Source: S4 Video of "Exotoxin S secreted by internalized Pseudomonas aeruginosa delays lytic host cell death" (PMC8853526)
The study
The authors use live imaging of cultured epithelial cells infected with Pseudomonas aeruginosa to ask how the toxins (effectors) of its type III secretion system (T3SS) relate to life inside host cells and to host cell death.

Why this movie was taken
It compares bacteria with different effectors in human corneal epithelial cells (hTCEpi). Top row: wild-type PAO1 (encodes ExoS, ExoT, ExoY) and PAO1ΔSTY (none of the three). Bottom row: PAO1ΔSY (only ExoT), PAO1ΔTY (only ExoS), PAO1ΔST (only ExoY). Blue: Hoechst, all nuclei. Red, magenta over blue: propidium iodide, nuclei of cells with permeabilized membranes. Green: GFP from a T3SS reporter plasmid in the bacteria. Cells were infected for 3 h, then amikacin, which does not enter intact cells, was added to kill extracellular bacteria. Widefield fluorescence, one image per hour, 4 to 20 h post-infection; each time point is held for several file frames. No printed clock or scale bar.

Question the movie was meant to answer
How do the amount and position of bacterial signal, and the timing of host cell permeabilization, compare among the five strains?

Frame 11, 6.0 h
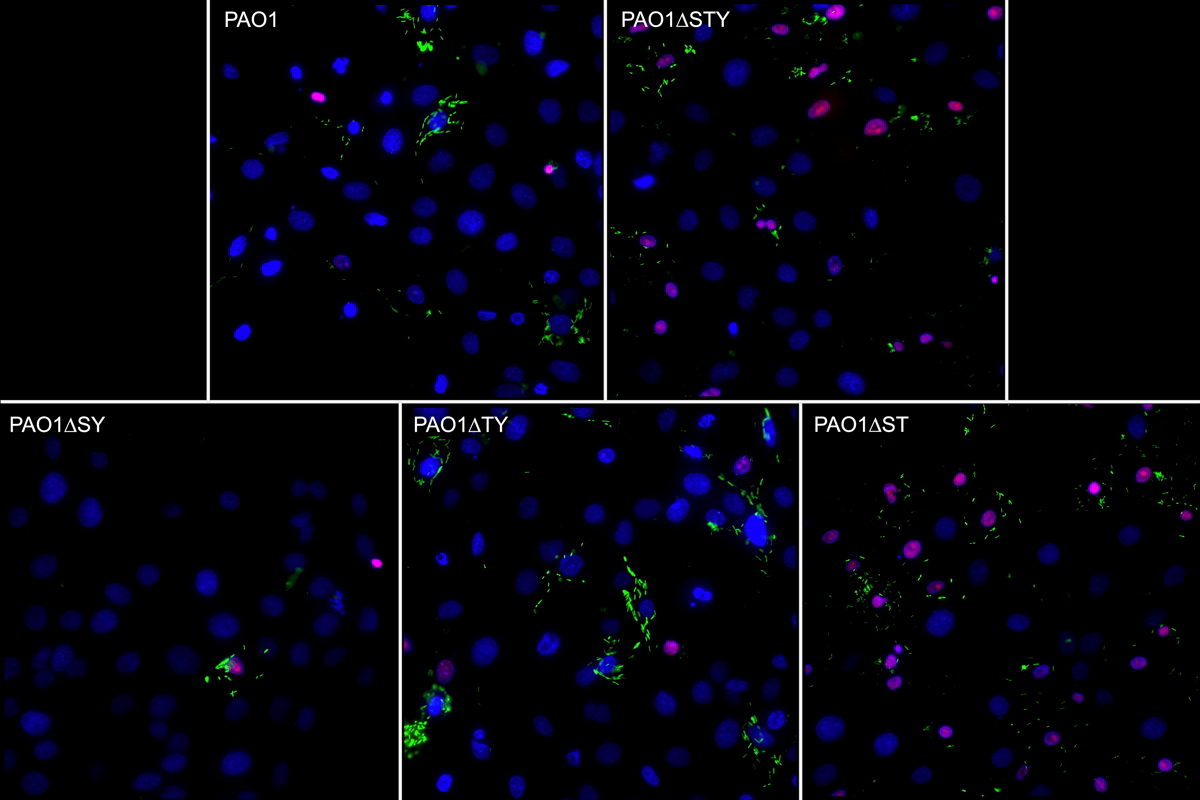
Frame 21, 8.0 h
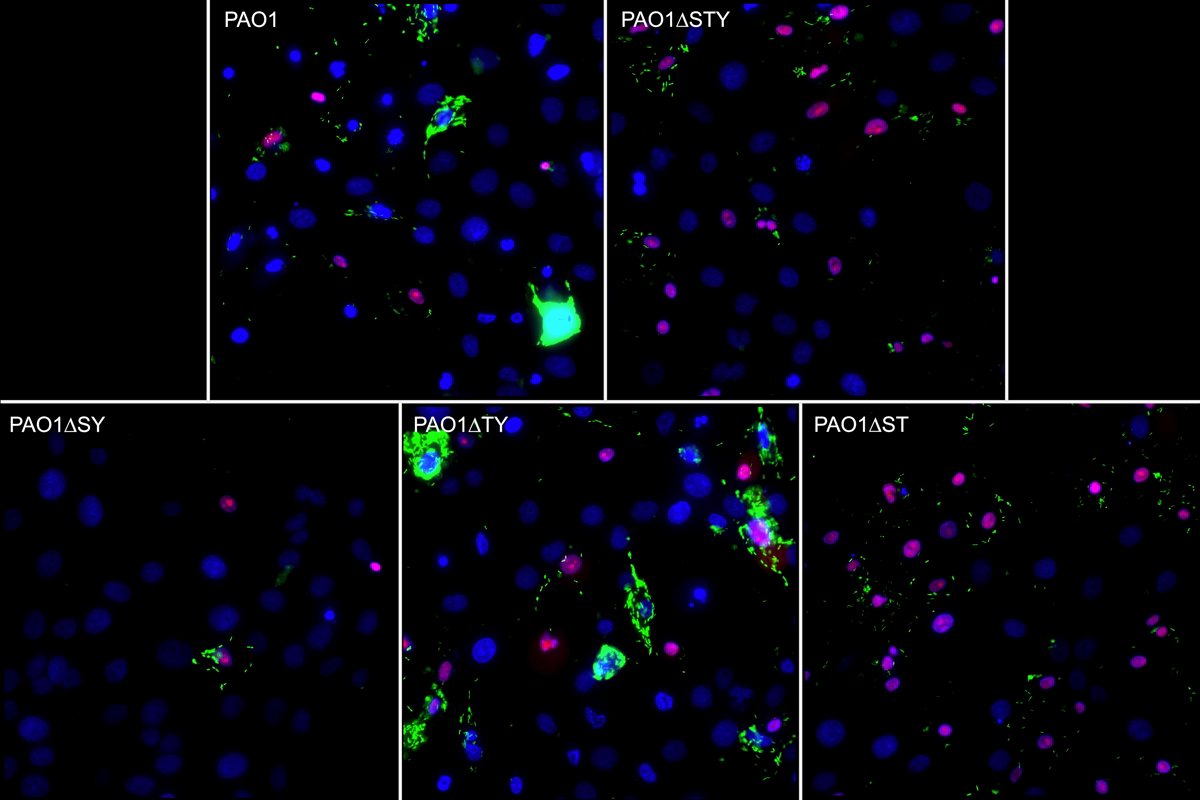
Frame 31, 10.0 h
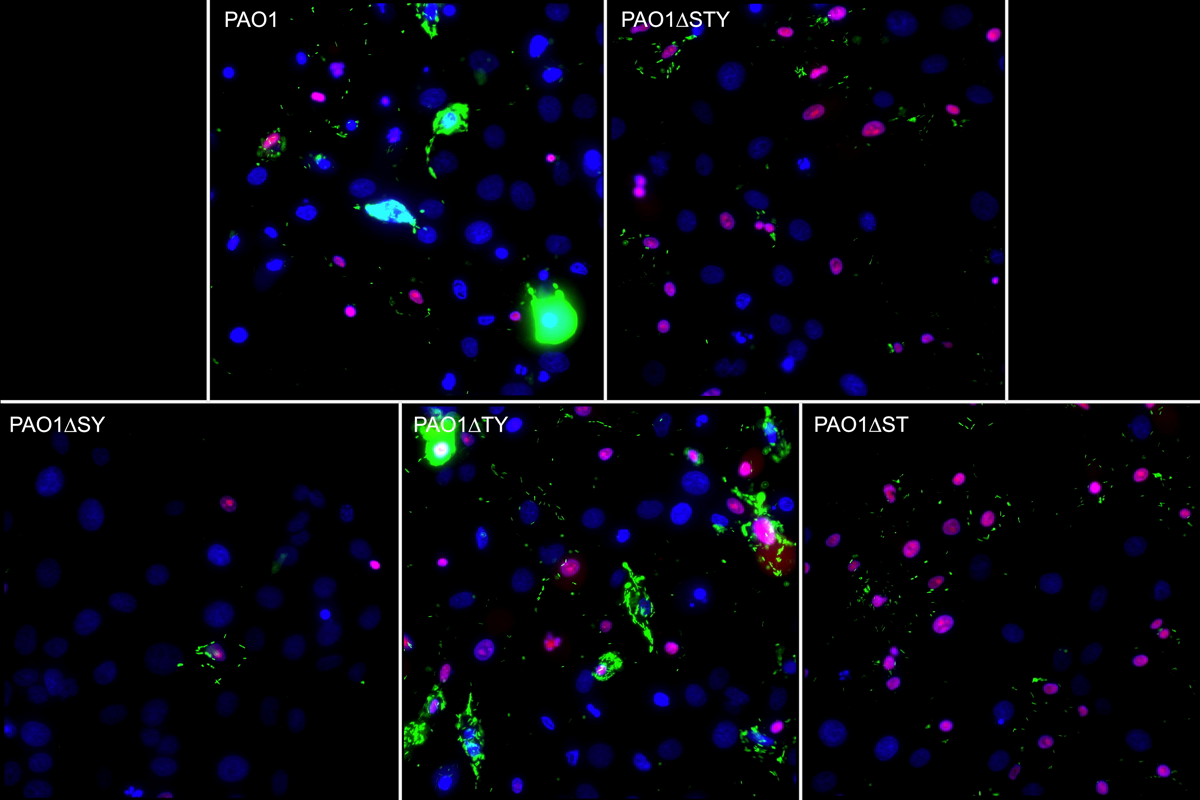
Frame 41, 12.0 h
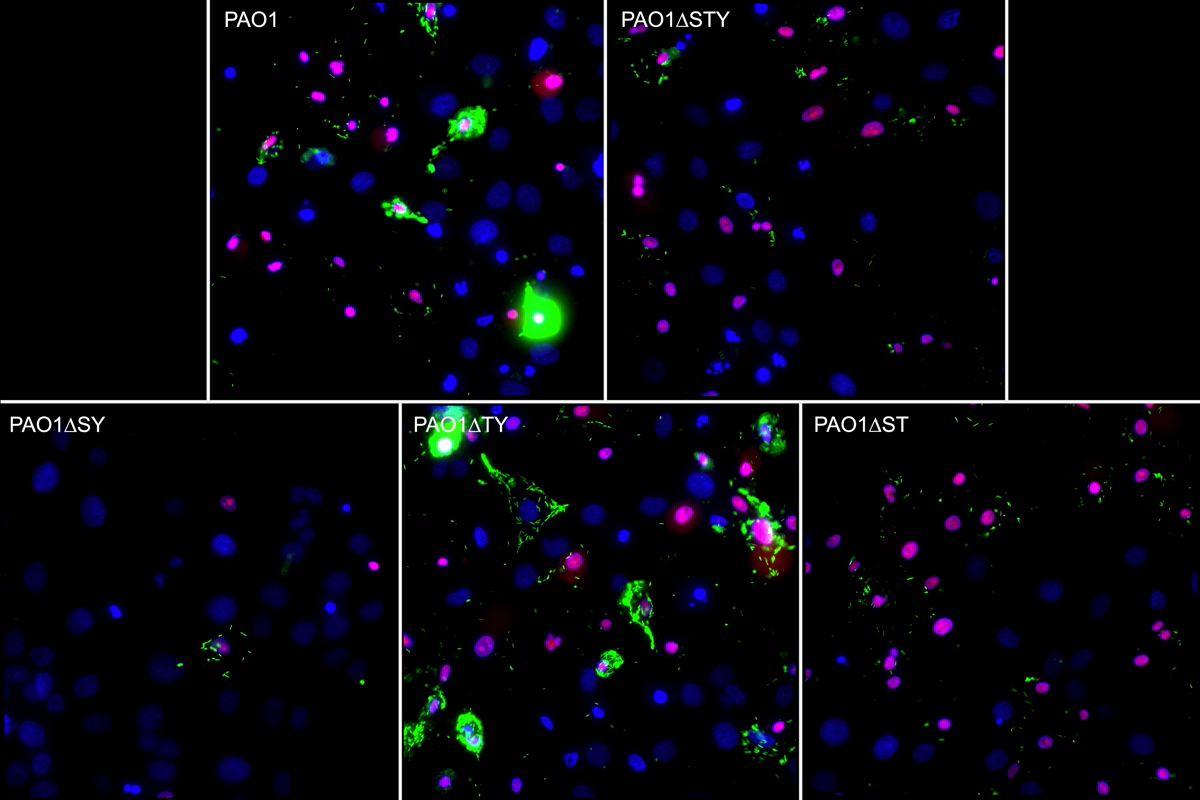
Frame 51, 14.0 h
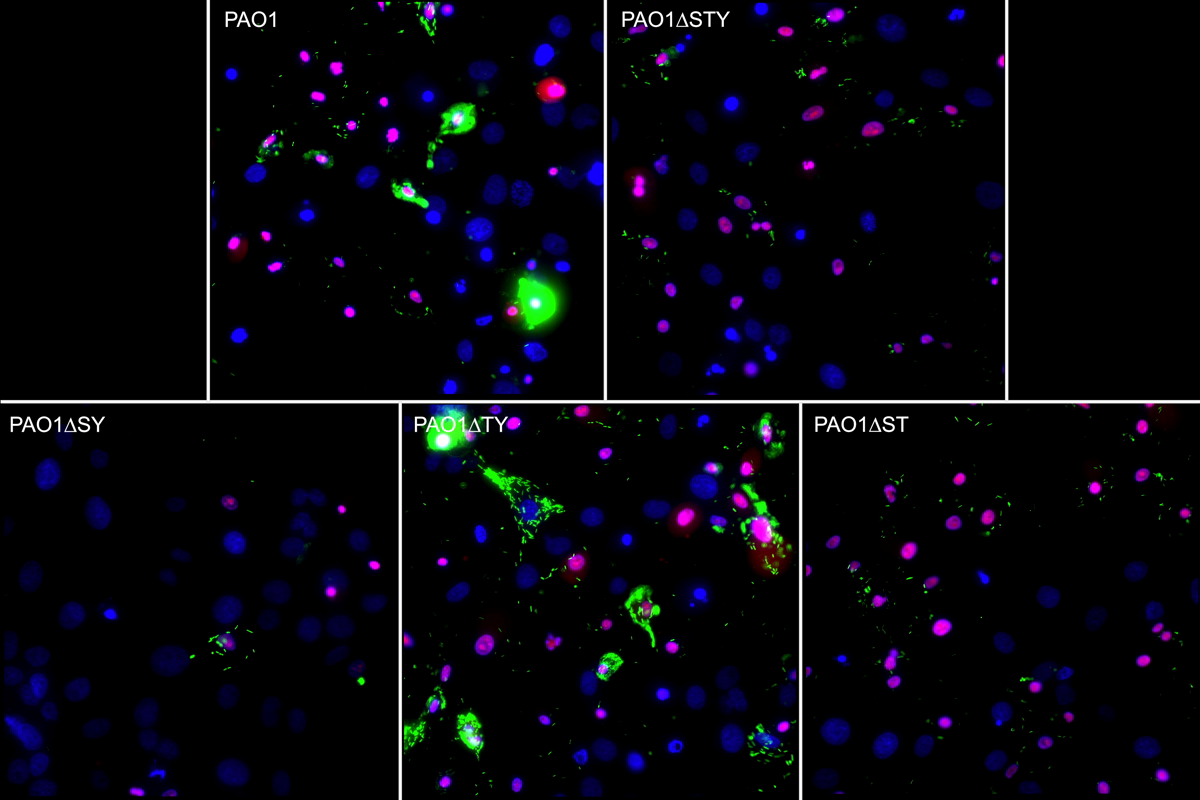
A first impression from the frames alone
The cytosolic signal in the nuclear-dye channel could be pyoverdine, a bacterial siderophore, trapped in intact host cells. Seen: packed hosts fill with diffuse signal in the Hoechst channel within about an hour, extending over the cell body and not only the nucleus, and mostly lose it around membrane failure. Known: PAO1 makes pyoverdine, a soluble siderophore that fluoresces under violet or ultraviolet excitation and is induced by low iron. Inference: crowded bacteria in the iron-poor cytosol may secrete it and the closed host membrane retains it, so it would report a bacterial iron-starvation state. Host NAD(P)H, Hoechst bound to bacterial DNA, or Hoechst retained after loss of host dye efflux are alternatives. It is not seen around the sparse ΔSTY or ΔST bacteria, which fits a load threshold.

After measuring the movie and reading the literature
Blue glow fills some infected cells before death
Three of eleven corneal cells packed with Pseudomonas filled with blue signal and lost it around the time their membrane failed, but nothing in the movies can tell a bacterial iron-scavenging pigment from the nuclear dye or another blue source.

The decisive tests are missing: no blue image of infected cells without Hoechst, no pyoverdine mutant, no iron control. What follows establishes the event and leaves its cause open.

Pseudomonas that make ExoS multiply inside corneal cells until the host membrane fails. The first reader saw some packed hosts glow throughout in the nuclear-dye channel and proposed pyoverdine, a fluorescent iron scavenger.

The glow is real but uncommon. It is clear in 3 of 11 packed hosts: 2 of 3 wild-type, 1 of 8 ExoS-only, with one more possible. In the spindle host, median blue over the body is 12 at 9 h, 252 at 10 h and 32 at 11 h, when propidium enters. The large host starts losing blue one image before propidium is visible. Green stays high when blue goes, so this is not bleed-through. Most packed hosts never fill, although hourly imaging may miss a short event. Strains without ExoS have no packed host, so their lack of glow tests nothing.

What is the blue? Hoechst was in the medium, and a stressed host might hold unbound dye until its membrane leaks. Four hand-picked hosts with little green show a weak version. But two counts went against this reading. Nuclei of dying cells brighten while shrinking, so total nuclear blue is about flat (median 1.01-fold in 25 wild-type and 1.07-fold in 30 ExoS-only cells): this is mostly condensation, not dye uptake. And the weak glow, counted blind, occurs in 5 of 17 low-green wild-type cells that later die but 1 of 38 in the other strains, against 8 of 70 in cells that never take propidium. The two brightest fills also hold several times the earlier nuclear signal, which simple dye overflow does not readily explain.

Those facts keep pyoverdine possible, yet none is specific for it, and failure of most packed hosts to fill counts against a simple load rule. NAD(P)H, and dye bound to bacterial material, also remain. I put Hoechst at about 38% and pyoverdine at about 28%; neither is established.

Of the other four movies none shows a clear fill, and only S5 is a fair test. Fig 5A does show one, and Fig 6A a tint, both unremarked. Figs 7 and 9 and S1 Fig add nothing. The nearest paper opened shows added pyoverdine as puncta in bronchial cells. A diffuse fill lost around membrane failure is what I did not find in print. Imaging without Hoechst should come first.

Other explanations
Pyoverdine kept in by the host membrane (about 28%): for - soluble-like fill, only in packed hosts at high amplitude, loss around membrane failure; it is imaged with 405 nm excitation in a Pacific Blue channel. Against - 7 of 11 packed hosts do not clearly fill (1 more is only possible), including ones as green as the filled hosts; weak glow in four low-green hosts, although vacuolar T3SS-negative bacteria would not be seen by this reporter. No specific test.
Host or bacterial NAD(P)H (about 12%): for - soluble, PAO1 infection alters NAD(P)H signal in A549 cells. Against - must saturate like Hoechst-stained nuclei on this display.
Rounding, thickness and display clipping alone (about 8%): they inflate brightness, but the large and spindle hosts fill while still angular and the large one dims as it rounds.
GFP bleed-through (under 2%): green persists when blue is lost.
Other or unidentified fluorophore (about 12%).

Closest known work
Nearest opened: PMC10913452 (passages). Same: pyoverdine visible by violet light inside epithelial cells. Differs: purified pigment added from outside, 24 h, distinct puncta. Left as new: a diffuse fill in a minority of cells packed with intracellular bacteria, lost around membrane failure, of unknown source.
PMC12498141 (passages): NAD(P)H imaging of PAO1-infected A549 cells; no link to membrane failure in passages seen.
PMC9765609 (passages): same cell line and Hoechst/PI design; no blue fill or siderophore report in passages seen.
PMC6703432 (passages): cytosolic PAO1; none seen.
PMC3599614 (passages): Hoechst called specific for nuclear chromatin in dying neurons.
PMC5955448 (not opened, abstract): pyoverdine enters C. elegans and takes iron.
PMC7674423 (not opened, abstract): Hoechst as a transporter substrate with complex fluorescence.

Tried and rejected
My first draft argued that nuclei brighten before the fill because the dye accumulates; integrated nuclear blue is about flat, so I withdraw that. It also said weak glow refutes a load threshold; the blind count gives 5 of 17 wild-type but 1 of 38 in the other four strains, against 8 of 70 never-PI false positives, so this is only a hint. Cells near the bright fills were excluded from that count to limit glare. GFP bleed-through rejected. Codec colour bleed explains only the striped texture on bacteria. A strict load rule fails because most packed hosts do not fill, with the limit that hourly images could miss a brief fill. The first ring measure was contaminated by neighbours' glare. Some boxes in a check hop between nuclei late and were not used. S1 HeLa ΔexoSTY haze spreads over the field and persists: a different pattern.

